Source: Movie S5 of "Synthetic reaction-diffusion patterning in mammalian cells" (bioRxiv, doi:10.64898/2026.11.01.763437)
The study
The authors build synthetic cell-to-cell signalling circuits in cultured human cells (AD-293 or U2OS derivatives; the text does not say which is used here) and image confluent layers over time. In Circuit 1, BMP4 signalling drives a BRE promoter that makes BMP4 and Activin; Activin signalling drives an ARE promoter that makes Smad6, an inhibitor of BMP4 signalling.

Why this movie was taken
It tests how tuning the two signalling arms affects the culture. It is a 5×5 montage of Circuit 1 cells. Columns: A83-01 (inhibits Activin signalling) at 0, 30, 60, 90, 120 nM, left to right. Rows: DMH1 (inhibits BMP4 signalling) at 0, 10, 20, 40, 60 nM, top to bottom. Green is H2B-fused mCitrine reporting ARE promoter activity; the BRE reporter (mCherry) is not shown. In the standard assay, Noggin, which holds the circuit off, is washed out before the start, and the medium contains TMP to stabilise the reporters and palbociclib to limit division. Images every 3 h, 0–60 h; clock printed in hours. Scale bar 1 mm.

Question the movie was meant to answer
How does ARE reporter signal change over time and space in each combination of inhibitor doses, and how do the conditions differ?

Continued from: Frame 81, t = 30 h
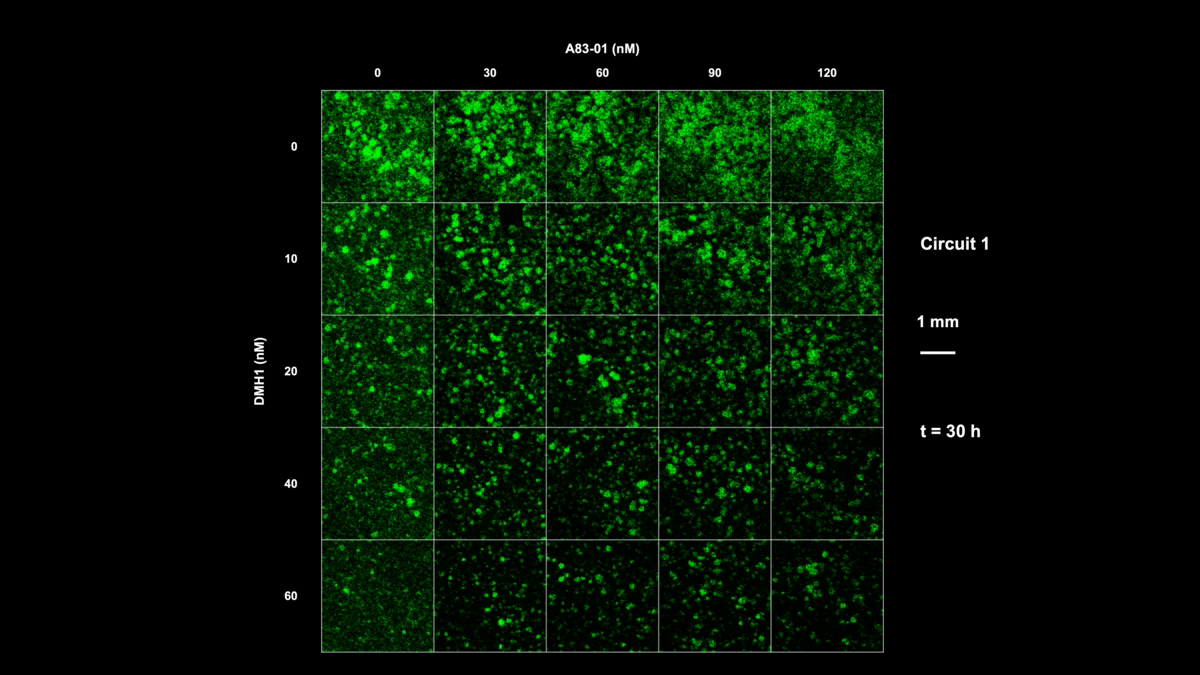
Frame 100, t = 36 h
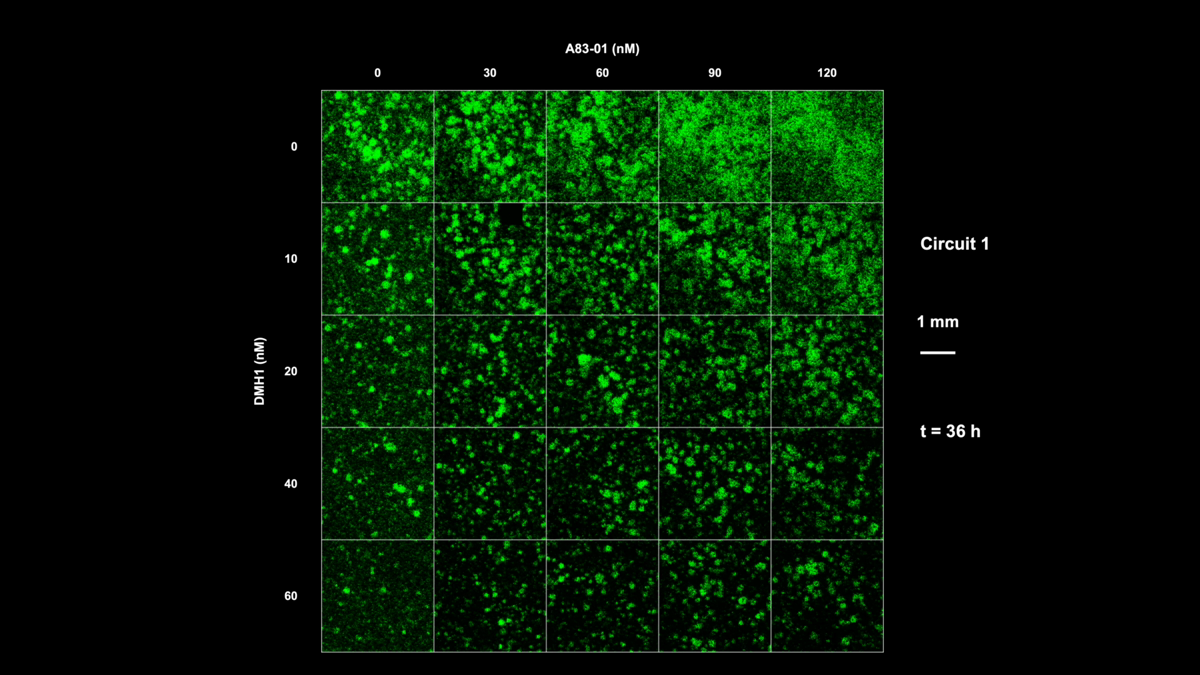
The BMP4 loop is now raising ARE output across whole layers where the Activin arm is most blocked. Without DMH1, cells at 90 and 120 nM A83-01 brighten strongly, and the formerly dim areas fill in throughout, so the layers look nearly continuous although their patch borders remain. At 10 nM DMH1 with 120 nM A83-01, separate clusters merge into a similar sheet. With too little Smad6, most cells can probably pass the BMP4 threshold, and their pooled Activin then overcomes the receptor block.

At 20–40 nM DMH1 with 90–120 nM A83-01, clusters brighten and widen, by a little under 10 µm on each side in 6 h, and some begin to touch. At 30 nM A83-01 with 40–60 nM DMH1, foci grow about as bright without widening, so the change is unlikely to be only brightness making edges detectable. Short-range recruitment of neighbours where the Smad6 brake is weak is the simplest reading.

Without A83-01, the weak signal between clusters thins, now very slightly even without DMH1, while the clusters persist. An intact brake confining BMP4 amplification to foci fits this, though loss of older reporter could also contribute.

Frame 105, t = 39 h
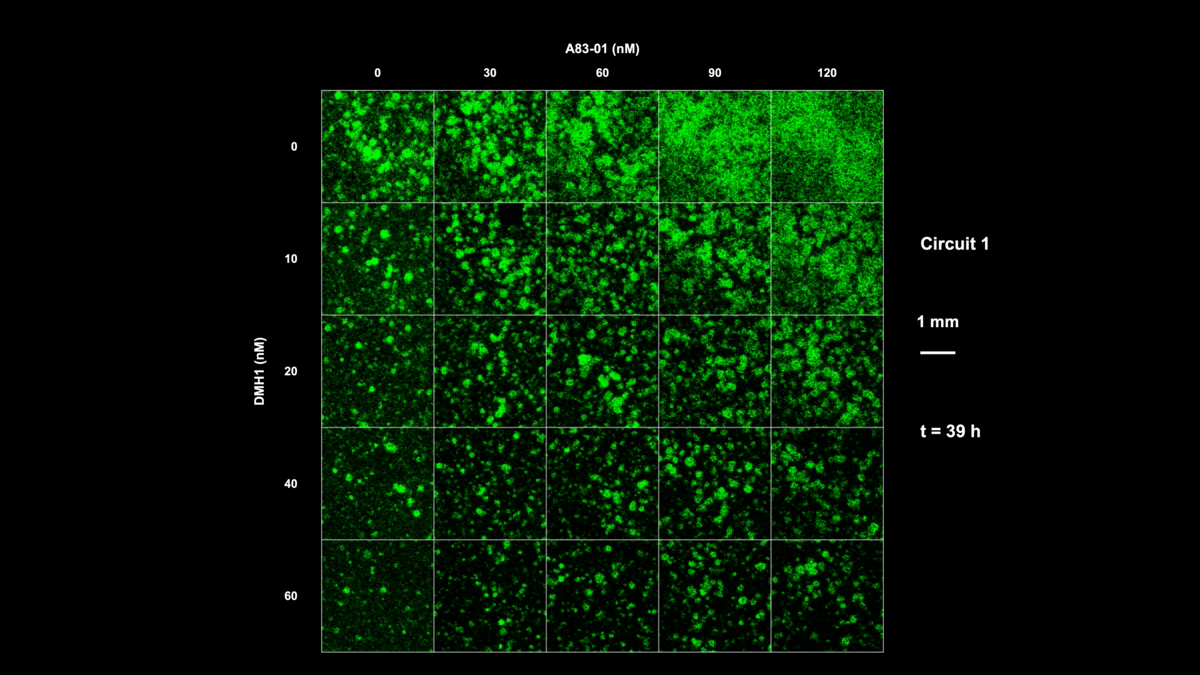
The BMP4 loop keeps raising ARE output where the Smad6 brake is weakest, at about the same pace as over the previous 6 h. Without DMH1, cells at 90 and 120 nM A83-01 brighten again, and the formerly dim areas gain more than their surroundings, so the layers are starting to even out. At 10 nM DMH1 with 120 nM A83-01, the merged sheet fills in further. Activin is probably still accumulating against the receptor block, although a stabilised reporter would also keep climbing at constant promoter activity.

At 20–60 nM DMH1, foci behave differently by A83-01 dose. At 90–120 nM they widen slowly, to roughly 0.15–0.2 mm across, and bright domains cover clearly more of the layer. At 30 nM they brighten but stay about 0.13 mm wide. A DMH1-weakened loop may reach threshold only near strong sources, with Smad6 setting how far out neighbours can follow; palbociclib makes growth of clones a less likely explanation.

Without A83-01, the surrounding weak signal thins a little more at every DMH1 dose. The number of bright clusters holds, but at 20 nM DMH1 more of them dim than brighten, consistent with local output held in check by Smad6.

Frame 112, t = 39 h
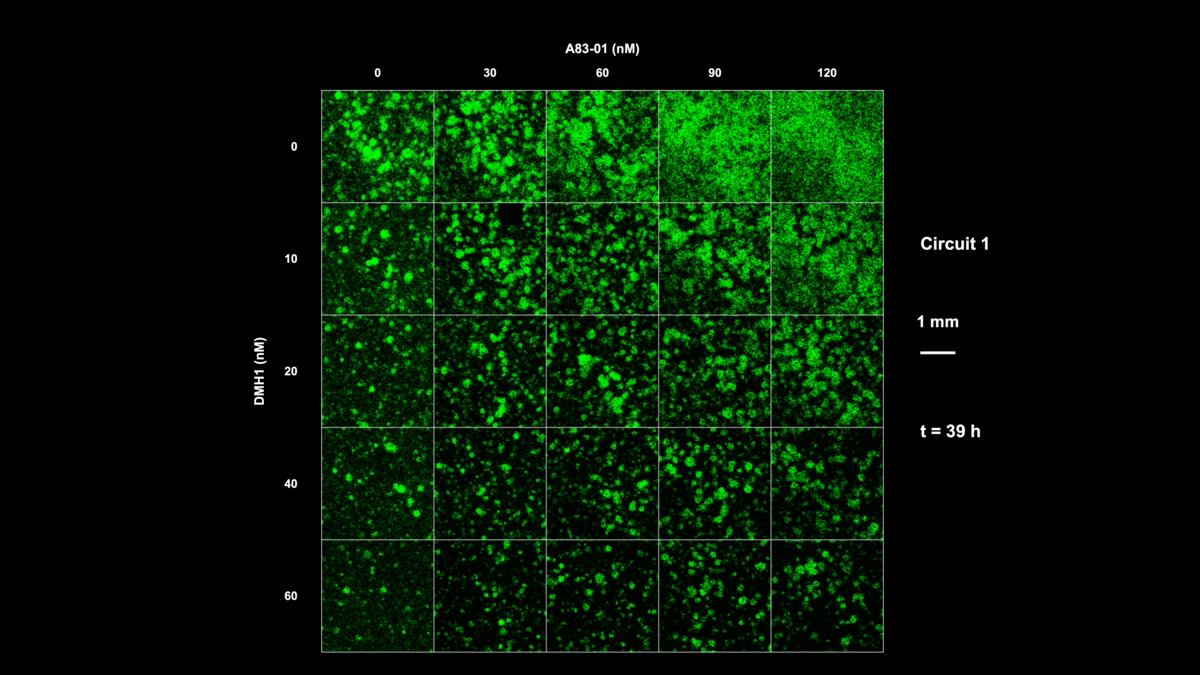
The circuit takes no new step here: the clock still reads 39 h, and cells in every inhibitor combination keep the same ARE reporter level, with the same foci, sheets and patch borders. This is one imaging time point held on screen, so the stillness doesn't show that Activin output has levelled off where A83-01 is high, or that Smad6 has brought the BMP4 loop to a steady state where it is absent.

The 39 h pattern stands: near-continuous ARE activity where the BMP4 arm is free and the Activin arm strongly blocked, separate foci where DMH1 weakens the loop, and sparse bright clusters over weak signal where DMH1 acts without A83-01. Only the next 3 h image can show whether the sheets keep brightening and whether the foci at high A83-01 keep widening.

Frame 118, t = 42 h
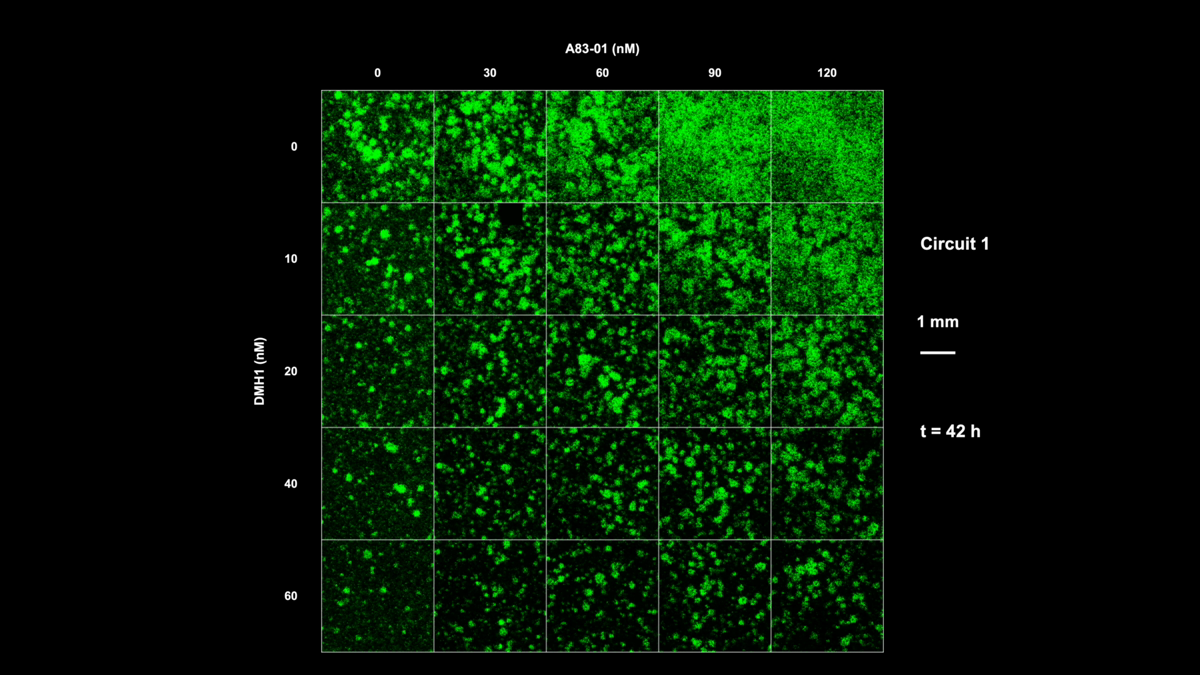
The BMP4 loop is still adding ARE output where the Smad6 brake is most blocked, in a step as large as the last ones. Without DMH1, cells at 90 and 120 nM A83-01 brighten, most of all in the dim areas, which are now a little over half as bright as their surroundings. At 10 nM DMH1 with 120 nM A83-01, weak cells between the bright domains gain and the sheet grows more continuous. At 60 nM A83-01 without DMH1, domains also enlarge and begin to join. Steady production of a stable reporter could give the constant pace, but the catching-up of the dim areas suggests that late responders are still being activated.

At 20–60 nM DMH1 with 90–120 nM A83-01, foci keep their positions but go on widening by a few micrometres on each side, with neighbours merging at 120 nM; at 30 nM A83-01 they hold their width. Short-range recruitment limited by Smad6 fits both. Without A83-01, the weak signal between the bright clusters keeps thinning by several per cent at every DMH1 dose, so confined and spreading activation are still moving apart.

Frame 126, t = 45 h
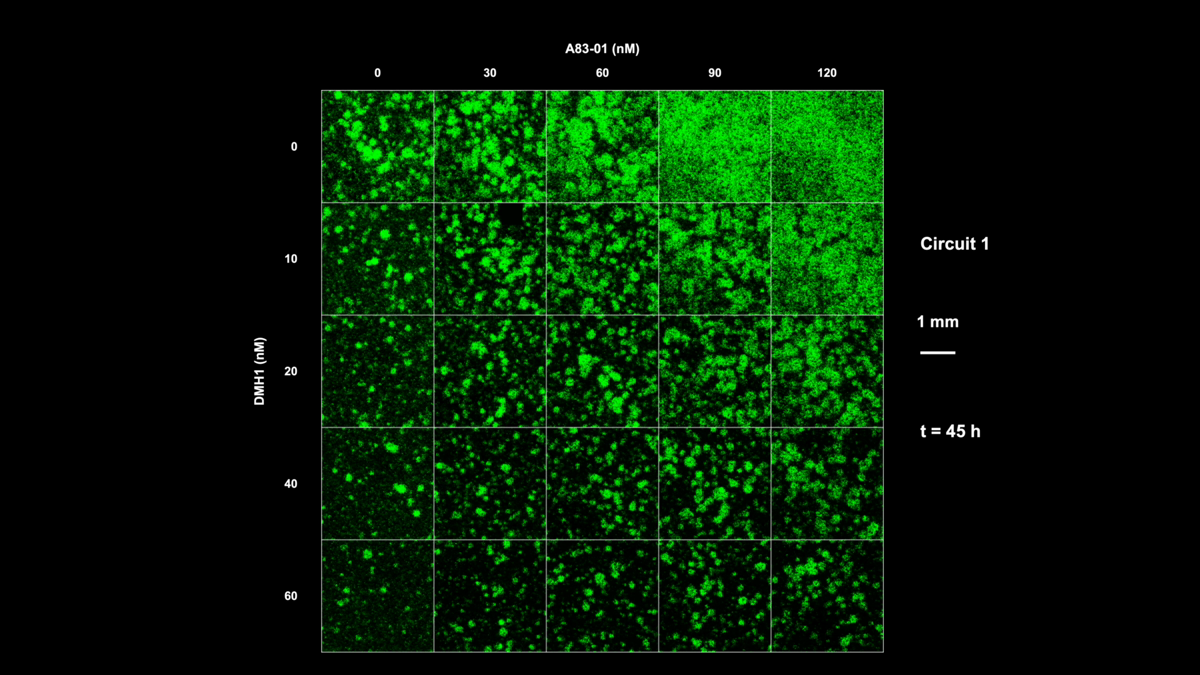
The circuit is still sorting into dose-dependent patterns rather than settling. Without DMH1, cells at 90 and 120 nM A83-01 keep brightening, slightly less than before in areas already bright and fastest in the dim ones. At 10 nM DMH1 with 120 nM A83-01 the sheet gains strongly, and at 60 nM A83-01 without DMH1 domains continue to fill towards each other. The BMP4 loop is probably still supplying Activin and reaching late responders, although stabilised reporter accumulation adds to the rise.

At 20–60 nM DMH1 with 120 nM A83-01, foci keep their centres while their outlines creep outward and bridge, so bright domains at 40 nM DMH1 now cover about a third of the layer. The ligand leaving them seems able to start amplification in adjacent neighbours once Smad6 is limited. At 30 nM A83-01 the bright area barely changes, which argues that the brake, more than fixed differences between cells, sets the outer limit. Several foci at high A83-01 have dimmer centres.

Without A83-01, the number of bright clusters holds while the weak signal around them thins at every DMH1 dose, consistent with continued Smad6 restraint or slow reporter loss.

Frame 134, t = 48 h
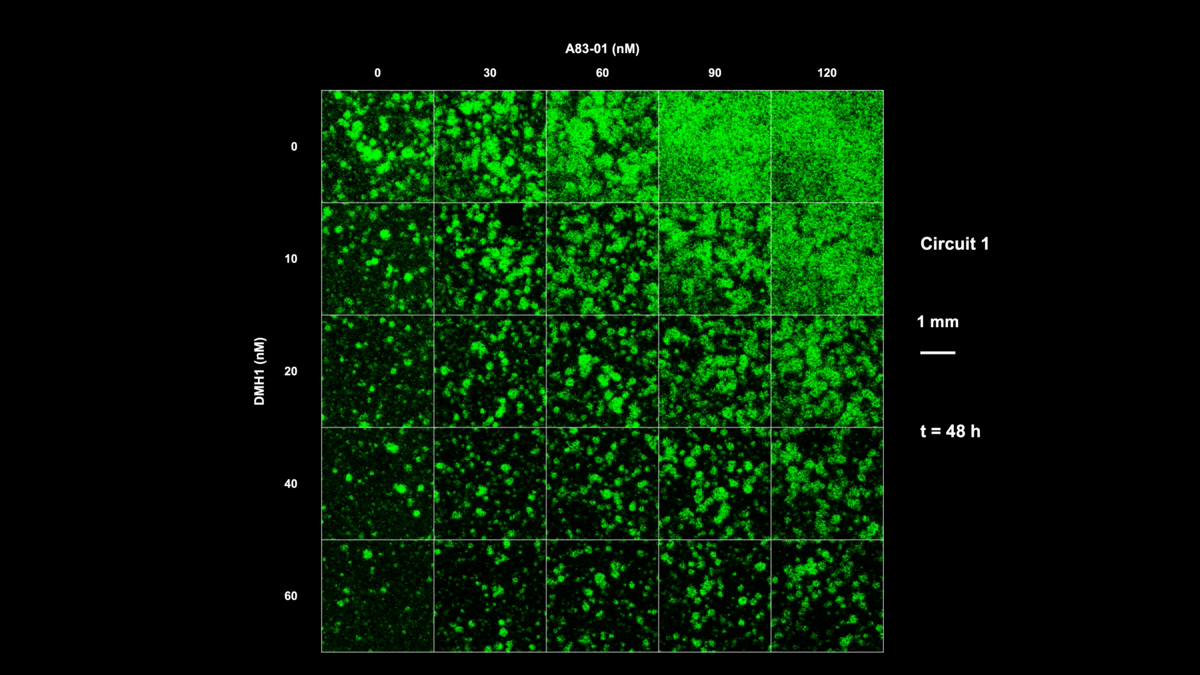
The circuit is still expanding ARE activity wherever the Activin–Smad6 brake is strongly blocked. Without DMH1, the layers at 90 and 120 nM A83-01 gain mainly in their dimmer areas, now about two thirds as bright as the rest, so these layers are evening out. The largest gains have moved to 10–20 nM DMH1 with 90–120 nM A83-01 and to 60 nM A83-01 without DMH1, where domains fill gaps. Continued Activin production fits this, since accumulation of stable reporter alone would not enlarge domains.

At 40–60 nM DMH1 with 120 nM A83-01, foci widen and link. Several foci at 90–120 nM A83-01 look ring-like, with less ARE signal in their centres. In the two-reporter movie of Circuit 1 from the same study, BRE-bright cells sit in the middle of a wider ARE-active zone and carry less ARE signal than the cells around them. The dim centres here may likewise be the cells signalling most strongly through BMP4, though BRE is not shown, and local cell density or cell loss could also do this.

Without A83-01, the weak signal between clusters thins a little more, while the cluster number stays steady.

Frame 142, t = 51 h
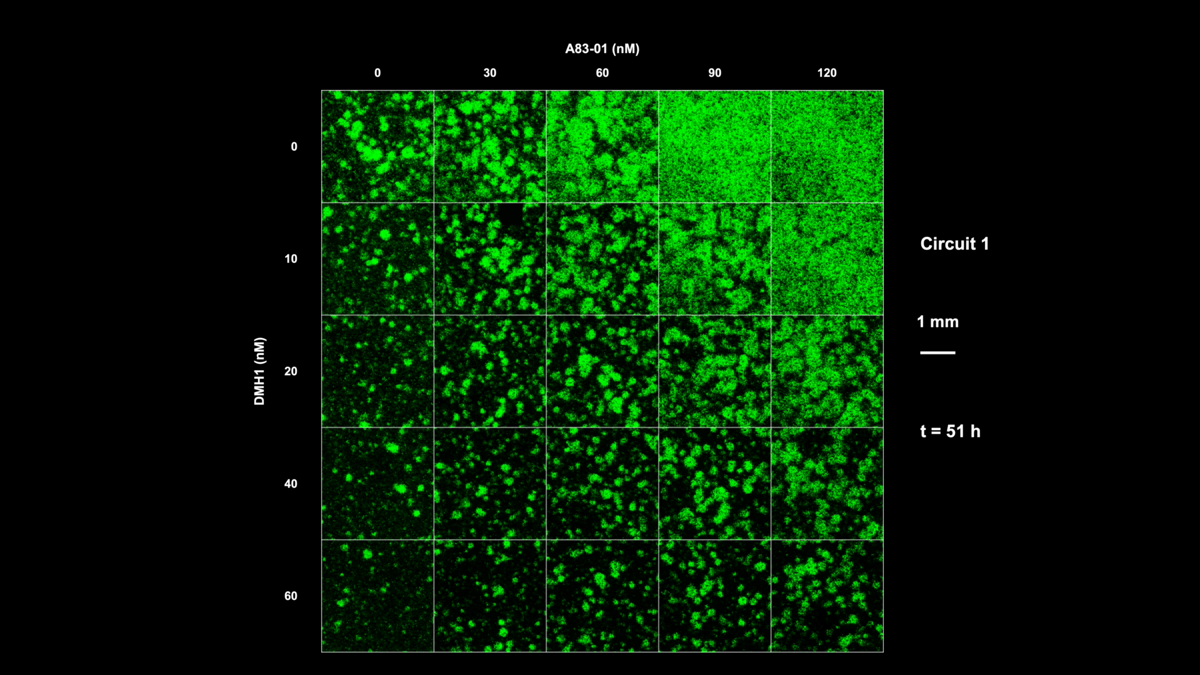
The BMP4 loop is still extending ARE output at intermediate balances of the two arms. Gains are largest at 10–20 nM DMH1 with 90–120 nM A83-01 and at 60 nM A83-01 without DMH1, where the gaps between bright domains keep filling. Without DMH1 at 90 and 120 nM A83-01, the already bright areas have slowed, while the dimmer areas continue to catch up. That slowing could mean ARE drive and reporter loss are nearing balance there, although the brightest layers have less display range left.

At 40–60 nM DMH1 with 120 nM A83-01, foci widen and merge further, and bright domains cover more of the layer at each step. Some ring-like foci fill in or are absorbed by neighbouring domains, mostly at 20 nM DMH1, and others keep their dimmer centres. The rings do not travel outward leaving a growing dark interior, so they don't look like a wave with refractory cells behind it. Dim centres made by strongly BMP4-signalling cells, or by local density, remain more likely than Smad6 shutting down the oldest cells.

Without A83-01, average ARE output is nearly steady, with only a slow thinning between clusters.

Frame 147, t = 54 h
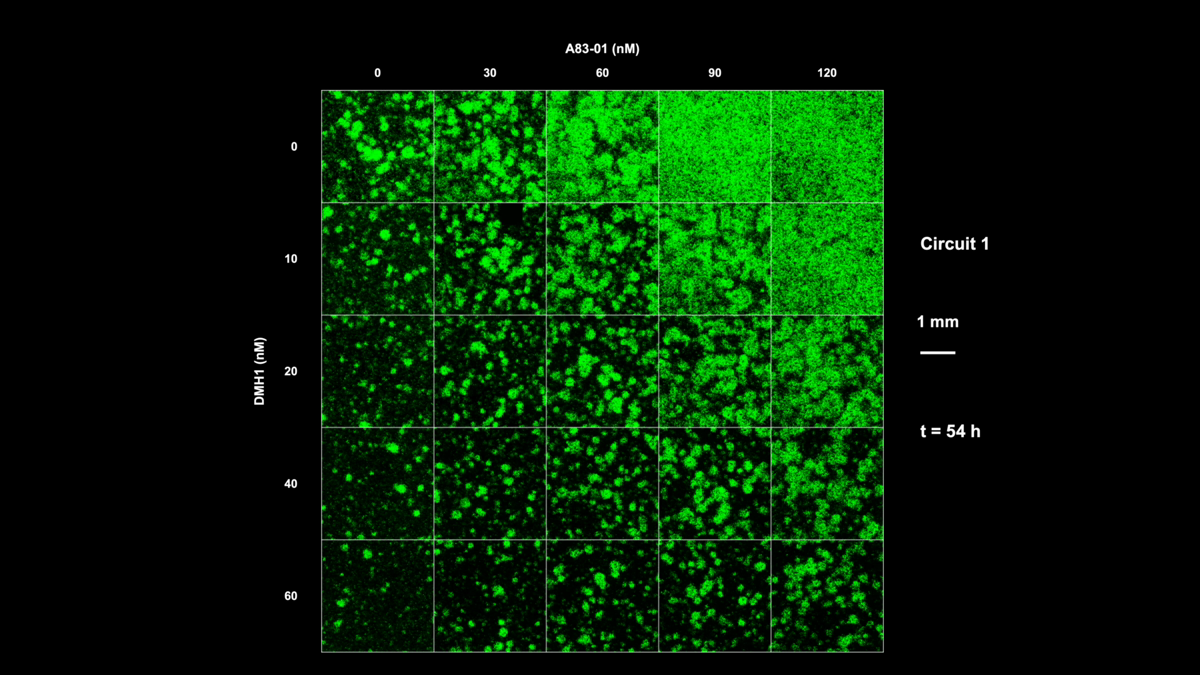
The circuit has not stopped: ARE activity is still spreading where DMH1 and A83-01 act together. Cells at 10–20 nM DMH1 with 90–120 nM A83-01 gain as much as in any recent step, and at 40–60 nM DMH1 with 120 nM A83-01 foci widen and join. Without DMH1 at 90 and 120 nM A83-01, the bright areas are nearly flat and most of the gain is in the formerly dim areas, now about three quarters as bright as the rest. Without A83-01, cells are close to steady on average, although single clusters still dim or brighten.

The pattern now reverses the 6 h order: in every DMH1 row, cells given more A83-01 show ARE activity over at least as much of the layer, even though the drug blocks the reporter's own input. The simplest explanation is that weakening Smad6 induction frees BMP4 amplification, and the extra Activin more than offsets the partial receptor block. In the same study's control movie, saturating A83-01 leaves ARE nearly dark while BRE rises across almost the whole layer, which supports a freed BMP4 loop. DMH1 counters this by limiting the loop, leaving foci.

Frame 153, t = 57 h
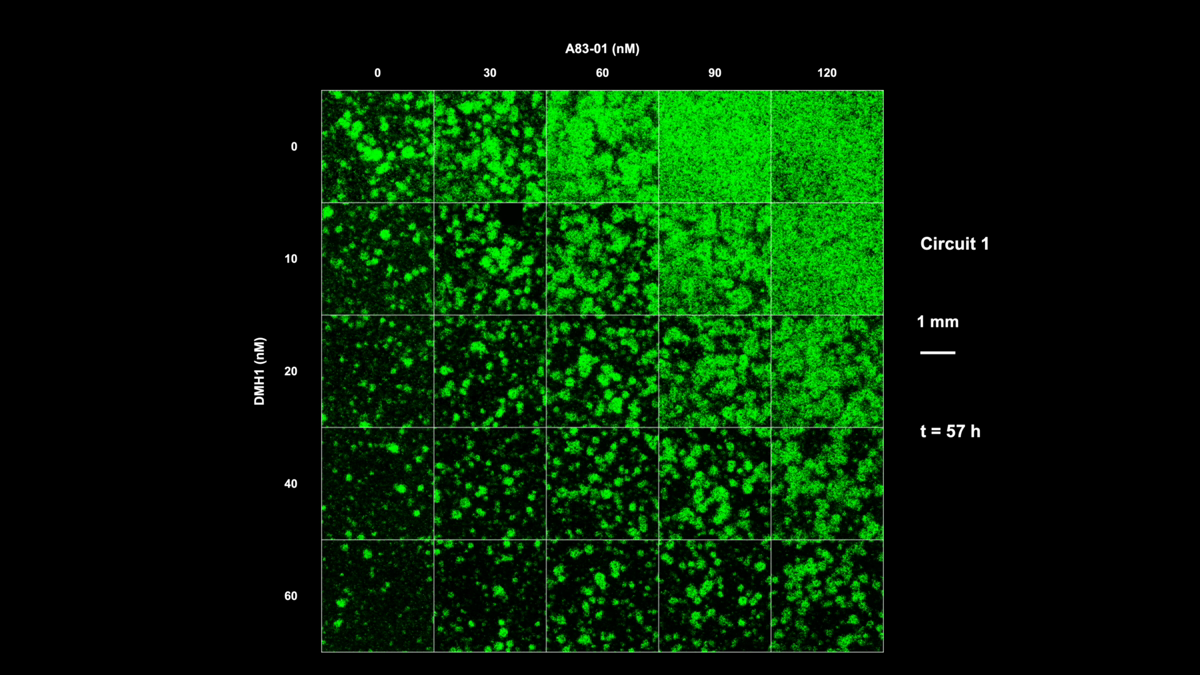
The BMP4 loop is still adding ARE output at intermediate balances of the two arms. At 10–20 nM DMH1 with 90–120 nM A83-01, weak cells in the gaps between bright domains keep gaining and the gaps shrink, and at 60 nM A83-01 without DMH1 the domains have nearly joined. At 40–60 nM DMH1 with 120 nM A83-01 the foci go on widening, so that at 40 nM bright domains cover about half the layer. These cells may sit close to the activation threshold and respond slowly to shared ligand; stable reporter adds to the brightness but would not by itself enlarge the foci.

Without A83-01, the weak signal between clusters has stopped thinning and the layers barely change on average.

The order of the conditions needs one exception: without DMH1, ARE output is lower at 120 than at 90 nM A83-01, and the dimmer area persists, though fainter. With the BMP4 loop already free at 90 nM, further A83-01 probably relieves little more Smad6 restraint and mainly blocks the Activin signalling that the reporter reads.

